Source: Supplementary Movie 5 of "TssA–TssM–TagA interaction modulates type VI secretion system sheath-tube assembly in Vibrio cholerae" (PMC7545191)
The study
The authors use fluorescence microscopy of Vibrio cholerae mutants to study how the type VI secretion system (T6SS) sheath-tube starts and stops assembling. The T6SS is a needle-like machine whose sheath extends inside the cell, contracts to drive an inner tube outward, and is then disassembled. TssA and TagA are two proteins that share a conserved domain and bind other T6SS parts.

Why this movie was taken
It compares two deletion strains side by side, ΔtssA (left, lacking TssA) and ΔtssAΔtagA (right, lacking both TssA and TagA). From the text, both carry the contractile sheath labelled with VipA-sfGFP, a fluorescent sheath protein, shown in grayscale; the labels in the frames give only the genotypes. Live bacteria lie on an agarose pad, imaged by widefield microscopy. The methods give 10 s per frame for 5 min, which fits the 31 frames. The scale bar is unlabelled in the movie, probably 5 µm as in the matching figure.

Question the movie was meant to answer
Does removing TagA change sheath assembly in cells that lack TssA?

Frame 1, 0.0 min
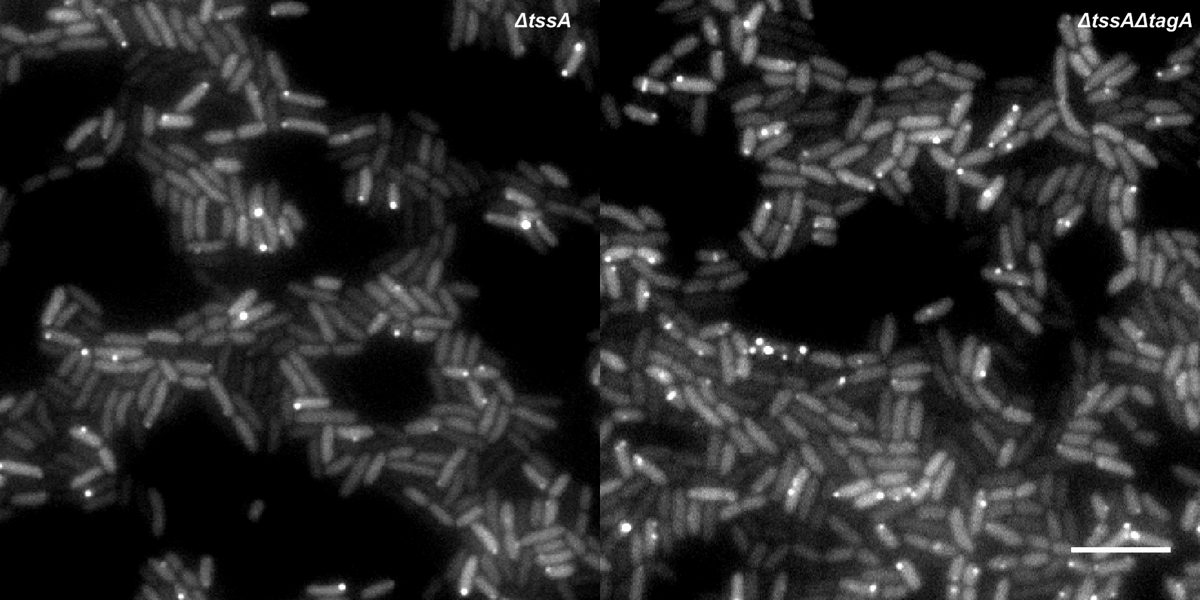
These Vibrio cholerae cells carry the parts of a contractile injection machine. In work on wild-type cells, a membrane complex and baseplate anchor it in the envelope, and VipA/VipB subunits polymerise around an Hcp tube until the sheath spans the cell, within tens of seconds. The sheath then contracts in milliseconds, driving the tube and its tip outward, and the ATPase ClpV recycles the subunits. TssA is thought to help start assembly and support growth at the sheath's distal end, while TagA sits at the membrane and stops extension once the sheath has crossed the cell. Both strains here lack TssA, so the test is whether also losing TagA changes how often sheaths form or how long they get.

At the start, most VipA-sfGFP is unassembled in both strains, filling the cytoplasm evenly, with brightness varying from cell to cell. A minority of cells hold compact foci, many at a pole or against the envelope. Two ΔtssAΔtagA cells hold something different: a narrow VipA bar lying across the cell's short axis, about 0.7 µm long in a cell of the sparse group at the field's edge and about 0.4 µm in a dim cell beside the large gap. These have the shape expected of extended sheaths; I see no such bar in ΔtssA. The foci could be short or contracted sheaths, sheaths seen end-on, or inert aggregates, and one frame cannot separate these. Growth, abrupt shortening or fading would mark working sheaths. The ΔtssAΔtagA field is more crowded, so raw focus counts are not comparable.

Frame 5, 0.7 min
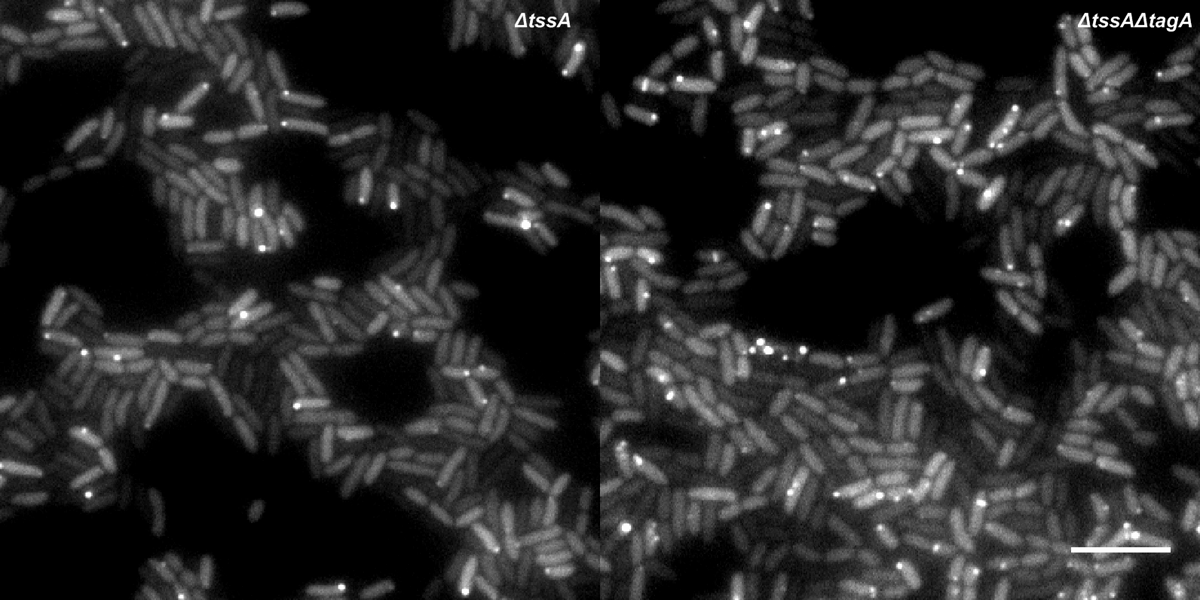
Some ΔtssAΔtagA cells are holding and slowly building sheaths, while most foci in both strains stay as they were. The long VipA bar in the sparse group keeps its full width-spanning length of about 0.7 µm for these 40 s, so it is a stable extended sheath. The bar in the dim cell beside the large gap lengthens from about 0.4 to 0.5 µm, only a few nanometres per second, while published wild-type sheaths grow at about 23 nm/s and ΔtssA sheaths at about 3 nm/s (PMC6745524). Growth without TssA is therefore possible here but slow.

New assembly sites also appear in this strain. A focus comes up at the tip of a cell near the top edge from about 0.2 min and brightens steadily, and one becomes clear in the long curved cell. The isolated cell's mid-cell focus dims slightly as a second, weak focus appears near its pole. Beside the multi-focus cell, a focus draws out briefly at 0.5 min and then jumps toward the cell end, which could be a short sheath contracting or a loose assembly moving.

In ΔtssA I see no bar and almost no change: foci keep their place and brightness. Lasting foci of this kind are more likely aggregates or stalled sheaths than cycling machines.

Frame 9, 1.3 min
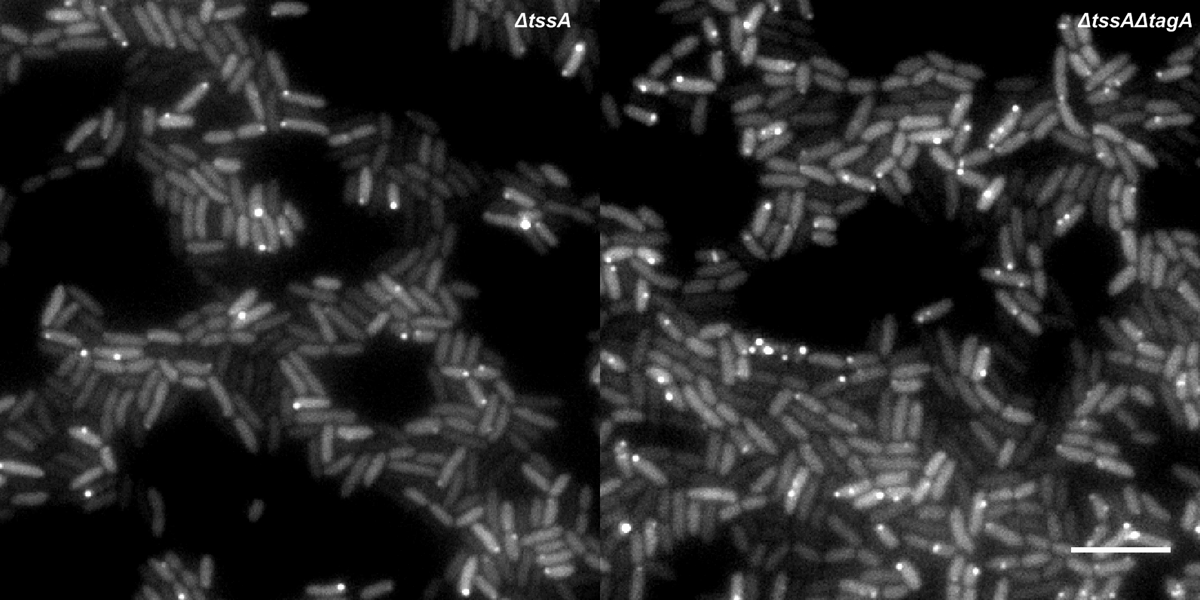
A ΔtssAΔtagA sheath fires. Between 0.7 and 0.8 min the long VipA bar in the sparse group drops from about 0.7 to 0.4 µm, becomes thicker and brighter, and then moves to the side wall. Shortening within one frame interval while the signal grows denser is what sheath contraction should look like, because the same subunits pack into a shorter, wider tube. Turning end-on could also shorten a bar, but would not explain the widening and the later move.

Other cells of this strain are at earlier stages. The bar in the dim cell beside the large gap reaches about 0.55 µm and spans its width. The focus near the top edge draws out across its cell's tip, a bar starts to extend from the junction where several cells meet, and two cells beside the long curved cell each gain a focus that persists and brightens. Beside the multi-focus cell, the focus that jumped earlier fades by 1.3 min, as ClpV-driven disassembly would predict. The isolated cell now has two foci, the newer one near its pole.

ΔtssA still shows no bar and no contraction; the clearest change is one polar focus that dims over about 40 s. Sheath growth and firing are so far visible only where TagA is also missing.

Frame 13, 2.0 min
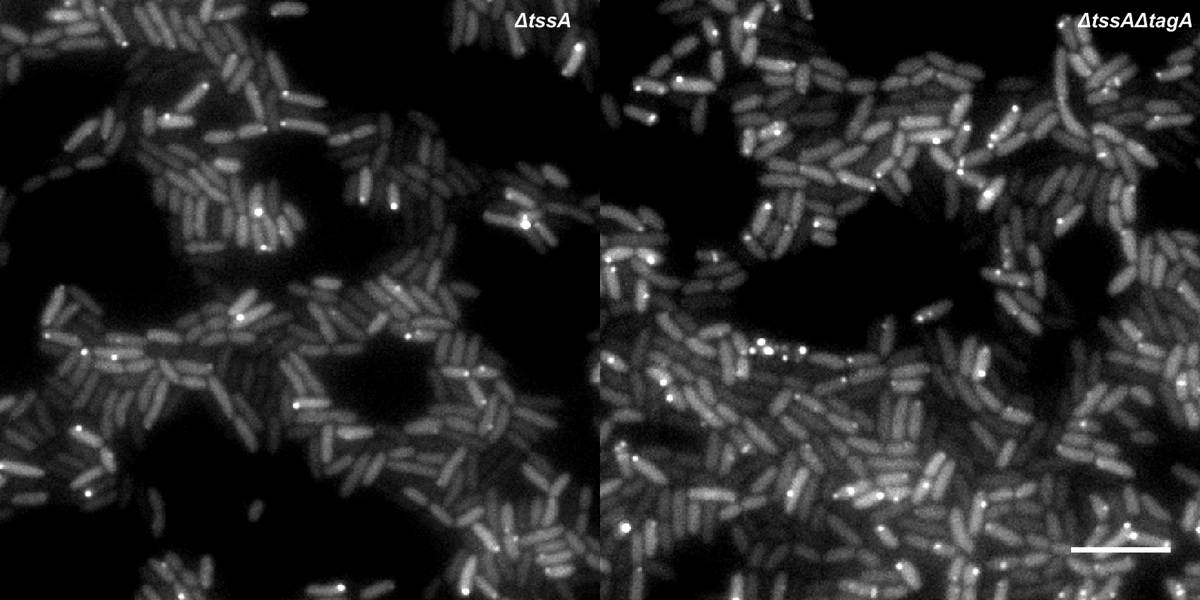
Several ΔtssAΔtagA cells are now extending sheaths at once, each slowly and across the short axis. Beside the long curved cell, one bar sharpens across its cell and another lengthens from about 0.35 to 0.45 µm, while the bar at the many-cell junction grows by a similar amount. This is roughly 2-3 nm/s, close to the published ΔtssA speed and about tenfold below wild type (PMC6745524). Losing TagA thus appears to let more sheaths start or keep growing without giving back the speed that TssA provides.

A second firing follows near the top edge: the short bar at a cell tip becomes compact and brighter between 1.7 and 1.8 min and then drifts. The contracted sheath in the sparse group keeps shrinking at the side wall, and another cell's focus, after moving to its pole, is gone by about 1.7 min. Contraction followed by loss over about a minute fits ClpV recycling.

New sites keep appearing: the dim cell beside the empty area gains a polar focus from about 1.7 min, and a focus at the end of a short cell bordering the gap strengthens at 2.0 min.

The multi-focus cell keeps its polar cluster while its inner foci move along the cell. ΔtssA foci mostly persist, with small shifts and no bars.

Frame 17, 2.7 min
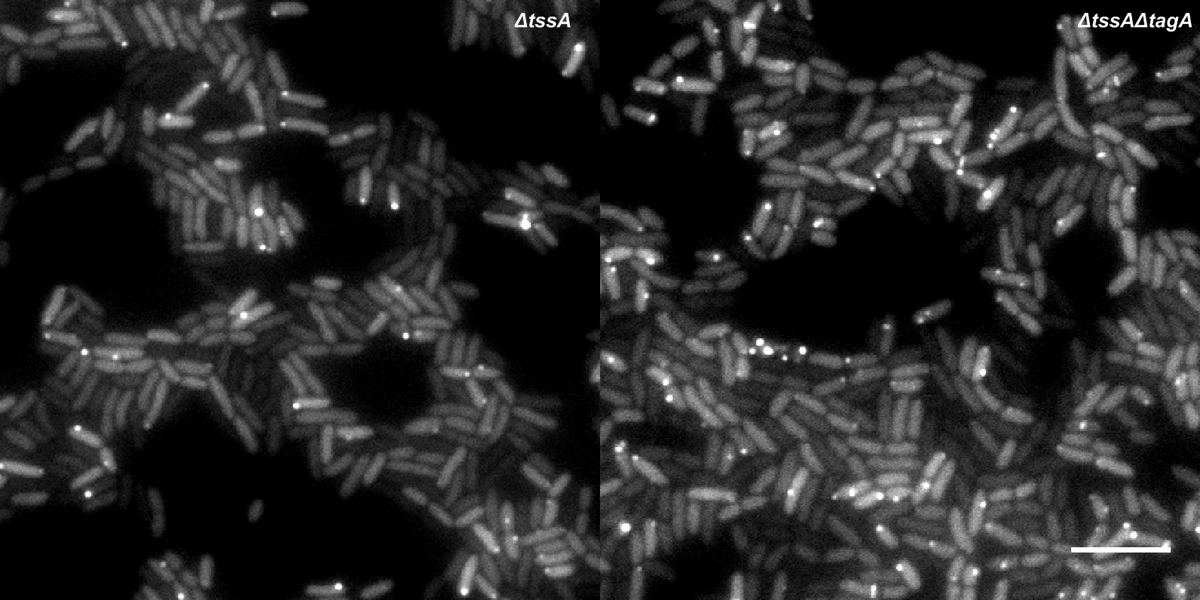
Sheaths in ΔtssAΔtagA cells are now going through growth, firing and recycling in parallel. Between 2.0 and 2.2 min the bar spanning the dim cell beside the large gap shortens from about 0.53 to 0.39 µm while its peak brightness rises by more than half, then rounds up: a contraction after at least two minutes of extension. A second bar in the packed lower region shortens and brightens in the same step.

Other sheaths keep extending. The bar at the many-cell junction reaches about 0.54 µm, the two bars beside the long curved cell now cross their cells, and a new one lengthens in a short cell at the gap's border from 0.33 to 0.5 µm. One of the two beside the curved cell already looks shorter and fatter at 2.7 min. The extended state lasts far longer here than in typical wild-type cycles, probably because growth is slow.

Loss is visible too: the contracted sheath near the top edge fades, and a polar focus in a vertical cell splits, weakens from 2.0 min and is gone by about 2.7 min, while neighbouring foci stay bright. This fits ClpV-driven disassembly, though that last focus was not seen to contract.

ΔtssA foci remain largely unchanged and no bar forms, so the difference between the strains is growing clearer.

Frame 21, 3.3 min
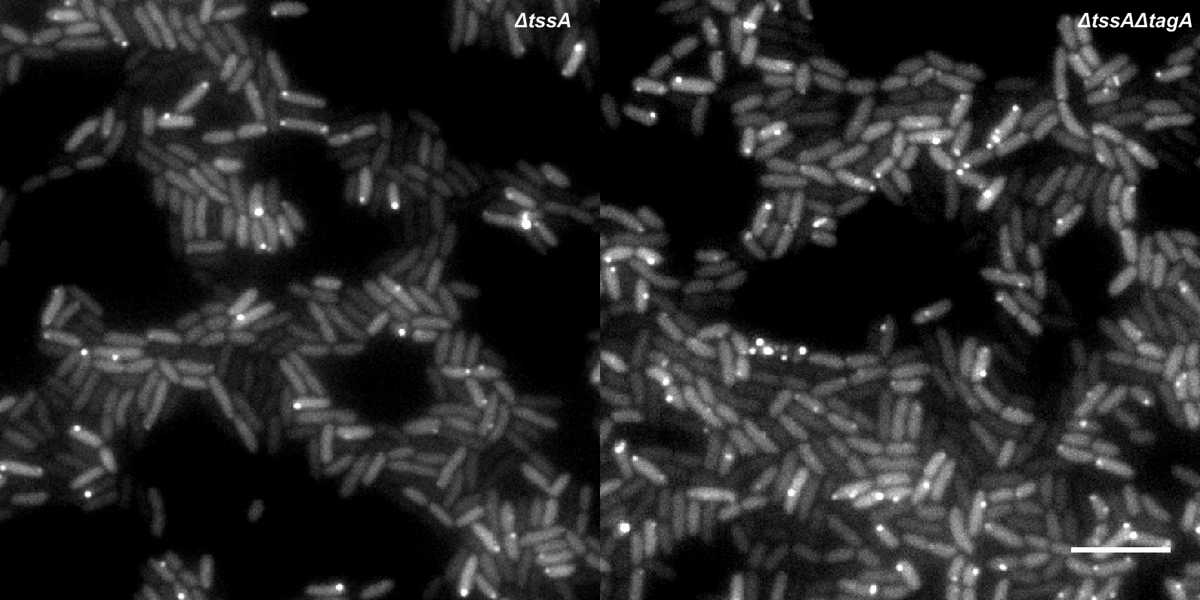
The sheath at the many-cell junction of ΔtssAΔtagA completes its cycle. Its bar shortens from about 0.54 to 0.36 µm between 2.7 and 2.8 min as it brightens, swings away from its original line by 3.2 min and is already smaller by 3.3 min. After firing, a contracted sheath may lose its hold on the baseplate, which would explain the swing. The tilt therefore follows contraction and does not argue against anchoring before it. Below the long curved cell, another shortened sheath moves to the cell edge and fades, and the contracted sheath in the dim cell beside the gap disappears over about 40 s. The focus where two cells meet end to end, in a row below the gap, also weakens from about 2.8 min and is faint by 3.3 min. These losses fit ClpV recycling.

Growth continues elsewhere: the bar in the short cell at the gap's border lengthens from about 0.5 to 0.7 µm, another bar beside the curved cell stays fully extended, and a new focus starts in a cell near the gap at 3.3 min.

ΔtssA shows its clearest event so far. A polar focus appears at about 2.8 min in a cell that had none and brightens to 3.3 min, drawing out only slightly. Assembly can therefore begin without TssA while TagA is present, but it is rare and stays short.

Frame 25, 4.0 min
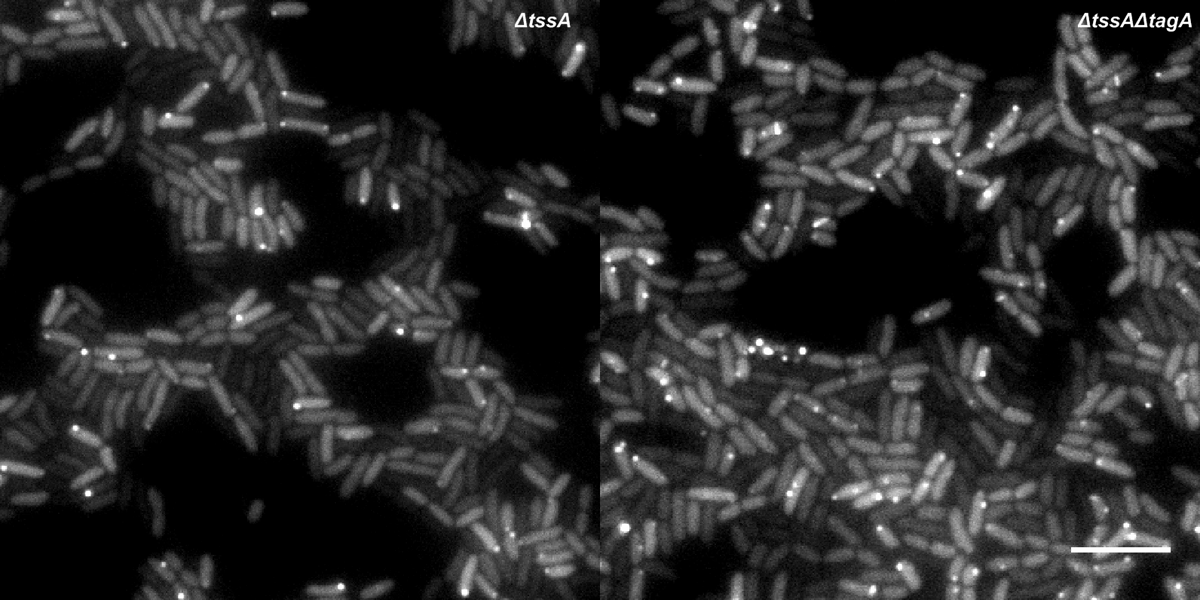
ΔtssAΔtagA cells are starting a new round of sheaths as earlier ones are cleared. Three new bars begin: one lengthens slowly in a cell near the large gap, one appears across the cell that borders it from about 3.7 min, and one emerges in the crowded lower region. A polar focus in the upper packed cells stretches from about 0.34 to 0.45 µm, and a small cell beside the rounded gap gains a focus that brightens but stays a point. The bar in the short cell at the gap's border reaches about 0.8 µm, the longest here, growing over nearly two minutes at about 4 nm/s.

The contracted sheaths at the many-cell junction and below the long curved cell are gone or nearly gone by 3.8 min. The dim cell's polar focus, which tightened and shifted at about 3.2 min, weakens by 3.7 min and is lost by 3.8 min, giving a lifetime of about two minutes. With several contractions already seen in its neighbours, a short sheath that formed, fired and was recycled is the likeliest reading, though drift out of focus remains possible for this one.

In ΔtssA, the new polar focus peaks near 3.5 min and then dims without becoming a bar. Most other foci stay fixed apart from small shifts. The active cycles remain confined to the strain that also lacks TagA.

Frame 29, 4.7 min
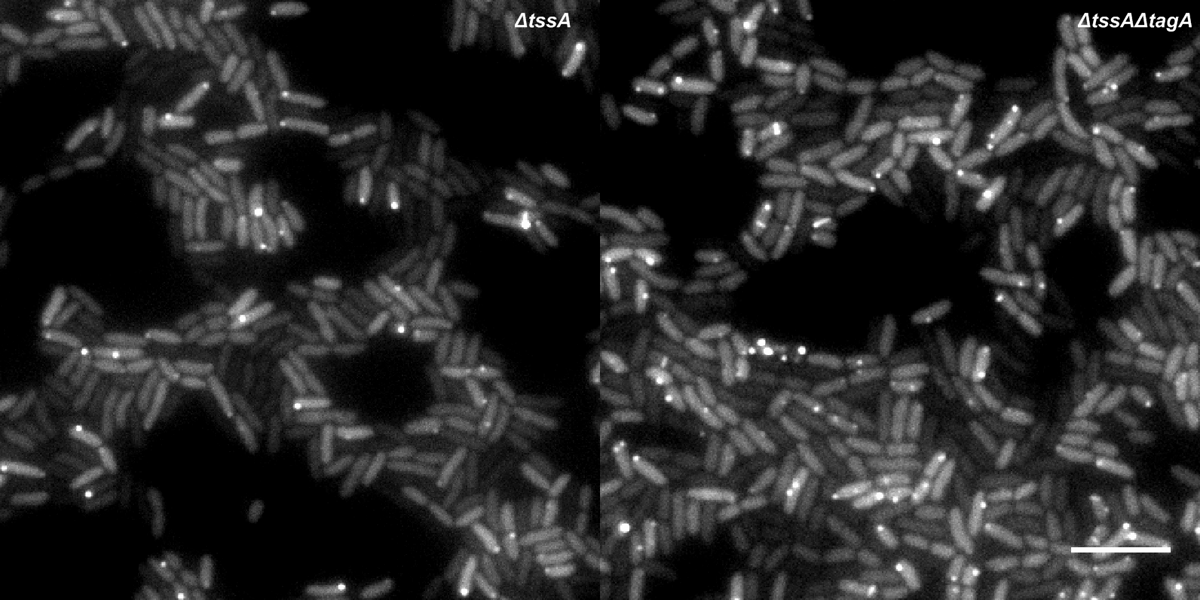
Two more ΔtssAΔtagA sheaths fire. Beside the long curved cell, a bar that had spanned its cell since about 2.5 min shortens from 0.58 to 0.39 µm between 4.2 and 4.3 min, becomes thicker and brighter, and by 4.7 min has moved to the cell's side. The simultaneous widening and brightening point to contraction; turning in place would not do this. Among the lower packed cells, the polar bar shortens from 0.49 to 0.35 µm at 4.5-4.7 min, again with a brighter core.

Growth goes on in parallel. One bar near the gap lengthens from about 0.34 to 0.49 µm, the bar in the neighbouring cell stretches across its width, and the 0.8 µm bar in the short cell holds. In the dim cell where a sheath fired at 2.2 min and was cleared, a new focus appears at almost the same place from about 4.5 min. A retained baseplate or membrane complex could be used again, but one case does not show that. The focus in the small cell beside the rounded gap brightens without lengthening.

In ΔtssA, the polar focus that appeared at 2.8 min fades into the cytoplasm by about 4.5 min, completing a small gain and loss with no bar. Most other foci persist. Slow sheath cycles are thus repeated in many double-mutant cells, which suggests that TagA normally limits assembly when TssA is absent.

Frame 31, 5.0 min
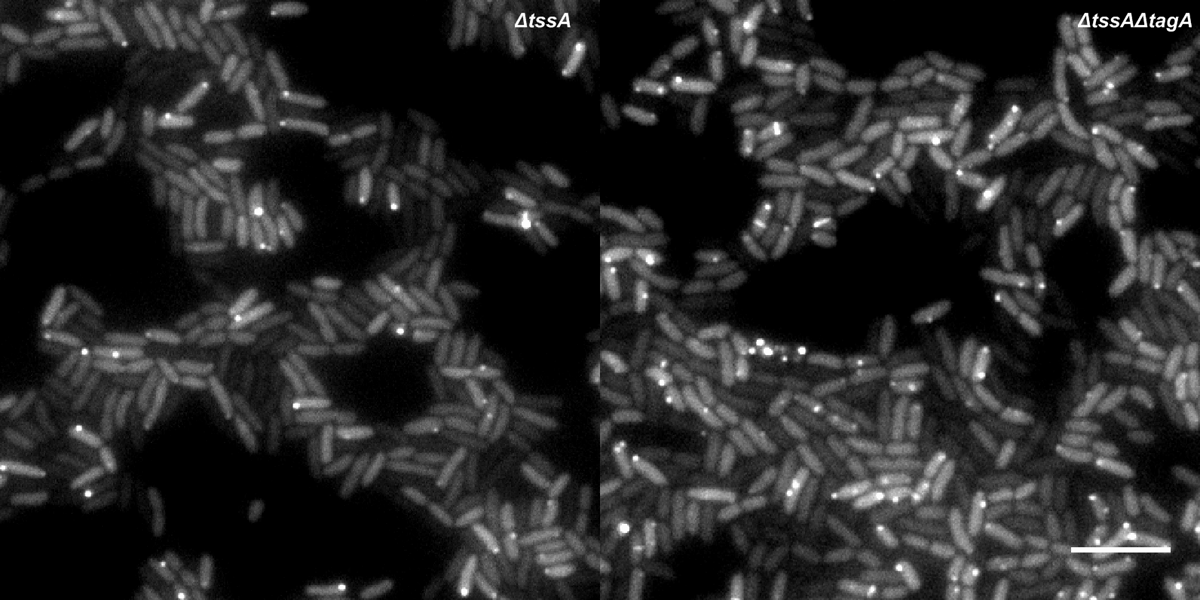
Over the last 20 s, ΔtssAΔtagA cells hold sheaths at every stage. One bar near the gap lengthens from about 0.5 to 0.6 µm, another in the crowded lower region extends, and the long bar in the short cell stays near 0.75-0.8 µm. The two sheaths that contracted recently remain compact and lie off their original line, not yet cleared. In the packed cells to the right of the rounded gap, a focus that was already distinct at 4.7 min brightens further. ΔtssA foci stay as they were, with no bar.

Across the five minutes, at least eight ΔtssAΔtagA bars shorten into compact bodies, six of these then fade, and four more bars are extended or growing at the end. I find no comparable bar or contraction in ΔtssA, only rare foci that come or go. Losing TagA therefore makes slow but complete sheath cycles visible in cells lacking TssA. Growth at roughly 2-5 nm/s stays far below the published wild-type speed (PMC6745524), so TssA is still needed for fast assembly. TagA probably blocks or caps young sheaths, or competes for a partner they need, when TssA is not there; the movie does not show which. Very short or rare ΔtssA sheaths could still be missed at 10 s sampling.

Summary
In wild-type T6SS, as known from other work, VipA/VipB sheath grows from an envelope-anchored baseplate around an Hcp tube, contracts in milliseconds and is recycled by ClpV. Here, without TssA, most VipA-sfGFP stays diffuse in both strains, and many foci persist from 0.0 to 5.0 min. These lasting foci are probably aggregates or stalled sheaths.

ΔtssAΔtagA cells also run slow sheath cycles. A focus appears, lengthens over one to two minutes into a bar across the cell's short axis (about 0.5-0.8 µm), then shortens to roughly two thirds within one or two frames, becoming thicker and brighter, often shifts away, and fades over about a minute. I count at least eight such contractions (for example at 0.8, 2.2, 2.8 and 4.3 min), six followed by loss, and four more bars extended or growing at 5.0 min. Extension runs at roughly 2-5 nm/s. ΔtssA shows no such bar; its clearest event is one polar focus that appears at 2.8 min and is lost by about 4.5 min without extending.

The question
Yes. Removing TagA from cells that lack TssA makes sheath assembly visibly more frequent and lets sheaths span the cell width, contract and disappear. Per cell area, sites with a strong local VipA change are about twice as common in ΔtssAΔtagA (18 against 8 per 100 µm²), so crowding alone does not explain the difference. Rescue is partial: many cells show no sheath, and growth stays far below the published 23 nm/s of wild type and near the 3 nm/s reported for ΔtssA (PMC6745524). TssA is thus not strictly required for initiation, extension or firing, but is needed for frequent, fast assembly. TagA probably restrains sheaths without TssA, by capping young ones or occupying a shared partner; the movie does not separate these. It is one field per strain, 10 s sampling cannot resolve contraction itself, bar lengths assume a 5 µm scale bar, and earlier work did find a few full cycles in ΔtssA (PMC6745524), so absence here means rare.

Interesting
Contracted sheaths often leave their original line, as at the many-cell junction near 3.2 min. They may detach from the baseplate after firing. Confidence in the movement is high, in the cause low. Co-imaging a labelled baseplate protein or TssM would test it.

One dim ΔtssAΔtagA cell clears a contracted sheath and gains a new focus at almost the same place from about 4.5 min. A baseplate or membrane complex may be reused. It is one case, and chance is possible. Longer movies with labelled TssM would test it.

Some ΔtssA foci, and the polar cluster of one multi-focus ΔtssAΔtagA cell, last all five minutes beside cycling neighbours. They may be VipA that ClpV cannot recycle. I am confident they persist, less sure why. Photobleaching recovery and ClpV co-imaging would separate inert aggregates from exchanging assemblies.

